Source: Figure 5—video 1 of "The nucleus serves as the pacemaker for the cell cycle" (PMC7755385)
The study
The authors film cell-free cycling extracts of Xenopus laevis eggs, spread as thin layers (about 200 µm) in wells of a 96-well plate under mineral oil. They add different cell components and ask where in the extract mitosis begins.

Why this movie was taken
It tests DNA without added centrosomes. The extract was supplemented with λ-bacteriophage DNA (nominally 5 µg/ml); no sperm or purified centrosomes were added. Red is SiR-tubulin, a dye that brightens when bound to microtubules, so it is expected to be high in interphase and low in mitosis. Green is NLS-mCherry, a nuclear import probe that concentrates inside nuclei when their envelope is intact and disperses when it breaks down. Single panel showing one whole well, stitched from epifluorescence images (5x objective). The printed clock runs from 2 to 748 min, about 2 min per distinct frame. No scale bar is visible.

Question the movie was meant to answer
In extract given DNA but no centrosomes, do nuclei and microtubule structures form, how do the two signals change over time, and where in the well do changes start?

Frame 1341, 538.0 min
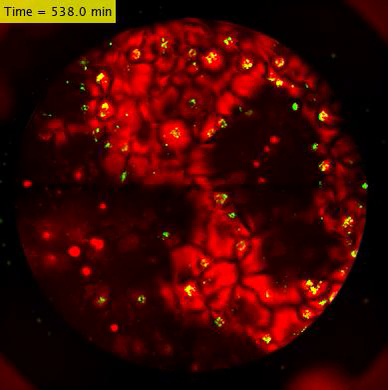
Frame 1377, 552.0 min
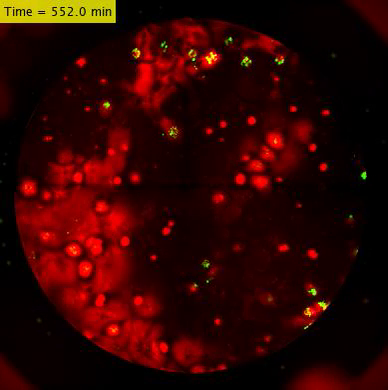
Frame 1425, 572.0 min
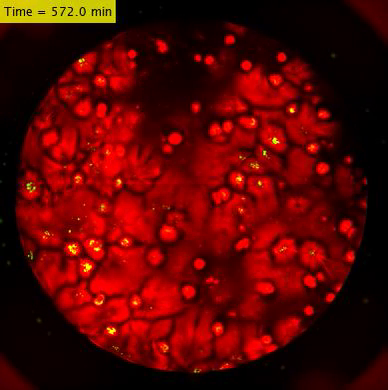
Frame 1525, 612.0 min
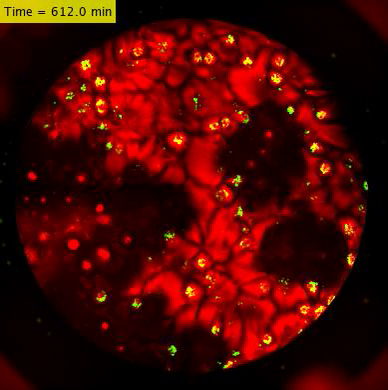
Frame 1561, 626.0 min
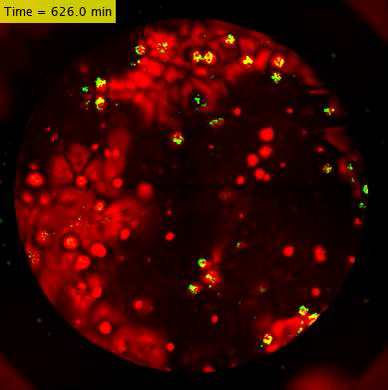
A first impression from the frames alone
Nuclei late in the movie look like islands that hold microtubules longest, although earlier nuclei sat where mitosis opened. Frames: at 514 and 584 min holes open beside the brightest left cluster, which keeps local arrays for roughly another 6-14 min. At 626 min the last lower-central arrays are small patches around three filled nuclei. At 374-402 min, by contrast, several holes opened around filled nuclei. Inference: an intact nucleus may have two opposed effects, concentrating Cdk1 activators while RanGTP or other chromatin signals stabilise nearby microtubules, so SiR-tubulin loss may misplace the true Cdk1 origin. Cdk1-cyclin B sequestration in nuclei is an alternative.

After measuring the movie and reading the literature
Late nuclei lose their lead into mitosis
In one well of frog-egg extract, microtubules near bright nuclei vanish earlier than around similar asters without nuclei in 5 of 5 middle rounds but not in the last 4 of 4, and the patches that seem to survive around late nuclei are only partly, if at all, due to the nuclei.

What cannot be tested here comes first: the movie has no Cdk1 reporter, no Ran perturbation, no unclipped images and no second phage-only well. Timing is seen; cause is inferred.

The first reader saw late nuclei standing as islands of microtubules after mitosis had swept past, and contrasted this with earlier rounds. At the named places this is visible: holes open beside the brightest left nuclei at 514 and 584 min, and three nuclei keep the last red patches at 626 min. In 9 of 10 measurements there, tubulin halves more than 3.5 min after a symmetric annulus.

They are not typical, but not alone. I mapped half-loss time in eleven rounds with locally tracked troughs. In round 3 nuclei lead by 2.7 min at the core. In rounds 10 and 11 the mean does not differ significantly from random placement, although an injected four-minute delay is recovered. Yet 20-21% of late nuclei, against 4-7% of random points, are held beyond 3.5 min. A fixed brightness cutoff, like an eye, shows islands in late rounds, and in rounds 4-8 too.

The decisive control uses asters without nuclei, matched for red contrast. Around bright nuclei, microtubules 60-110 µm out disappear 1.3 to 2.2 min earlier than around matched asters in 5 of 5 rounds (3-7), and at the same time in 4 of 4 (8-11). Within 50 µm a late excess of 1.5-1.7 min remains in 2 of 2 last rounds, at two to three standard errors, where pixels clip and mitotic remnants stand. Nucleus-free asters are themselves held about a minute at their centres.

Other movies give no support for holding beyond the core. Phage nuclei with centrosomes show a core hold of 0.3-0.6 min in 5 of 5 rounds, and extra nuclei in late areas in 3 of 5, which goes against my reading. Sperm nuclei lead just outside the core in 9 of 9 rounds, so the fading was not reproduced. Green nuclei outlast local microtubules in all three movies, which makes green dots look stranded.

My reading, for this well only, is that the nuclear lead fades as a few sources dominate and fronts slow from about 65 to 31 µm/min. Bright asters and front-meeting zones then make many nuclei look like islands. The paper reports growing dominance and non-source nuclei, and its Figure 5A shows it; Nolet and colleagues describe competing pacemakers. The matched per-nucleus comparison is what is left as new. A small RanGTP or sequestration effect at the core remains open.

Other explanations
R1. RanGTP or chromatin stabilises nearby microtubules (about 15%). For: the core excess of 1.5-1.7 min in rounds 10-11; +0.3 to +0.6 min in 5 of 5 rounds of phage + centrosome extract; more strongly held nuclei than random points. Against: no matched effect in the 62-112 µm ring in rounds 8-11, and nuclei early in sperm extract, where chromatin is also present. Denser asters could be how such a signal acts, so matching on contrast does not exclude it. Untested: no Ran perturbation.

R2. Late nuclei delay Cdk1 activation around them, by sequestration or a replication checkpoint (about 10%). For: green loss lags local microtubule half-loss by 2.9 min in round 3 and 6.3 min in round 11. Against: the lag is 5.0-5.5 min in Fig 5 video 2 and grows from 1.1 to 4.5 min in sperm extract, where nuclei stay early, so it does not imply local holding. Untested: no Cdk1 reporter.

R3. Measurement artefact in the core: clipping lowers the apparent peak and delays half-loss; green bleed-through; mitotic remnant (about 50% likely to account for the residual core excess, a separate question from the main cause). For: confined to 50 µm; clipping concentrates at nuclei. Against: cannot explain the fading lead in the ring, where 1-7% of pixels saturate. Untested: raw unclipped data.

R4. Selection of conspicuous examples: partly supported. The median late nucleus is near zero, but the late tail is larger than at random points, so selection is not the whole answer.

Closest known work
Nearest: PMC7755385 (opened). Same movie; nuclei act as sources, not all of them, and dominance grows. Left as new: a per-nucleus comparison with nucleus-free asters, in which the ring lead is present in rounds 3-7 and absent in 8-11 of this one well.
PMC7314552, Nolet et al. 2020 (opened, passages only): nuclei as pacemakers, competition between pacemakers, nuclear density and import strength controlling period. Same: competing sources leave many nuclei as followers. Differs: one-dimensional tubes; the passages read do not report local microtubule persistence.
PMC7948514 (abstract only): ongoing replication forks delay nuclear envelope breakdown in Xenopus extract; a lead for the green lag, not a test.
PMC10881172, PMC10284841, PMC1797610 (abstracts only): RanGTP or chromosomes promote microtubules in spindle assembly; general support for R1, not for loss timing at a mitotic front.

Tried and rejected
First loss-time map used one well-wide window and misassigned the early left region to the next interphase (blank patches); replaced by locally tracked troughs.
A correlation of delay with green brightness (rho 0.53-0.54) used a green maximum taken up to local loss. At a fixed earlier time it is 0.49 in rounds 10-11; with aster contrast and arrival partialled out it is not significant in rounds 8-11 and negative in rounds 4-7.
The 80%-of-peak time was not used as evidence because clearing inside asters can mimic mitosis.
Checks returned no output; two movies were re-run in 32, 33 and 38. In checks the column labelled 30 repeats the 50% map and is ignored.
'Late patches are enriched in nuclei': rejected in this movie (0.87x, 0.94x) but not in Fig 5 video 2 (1.15-1.40x in 3 of 5 rounds).
'The late islands are pure selection': withdrawn, because 20-21% of nuclei versus 4-7% of random points exceed +3.5 min.

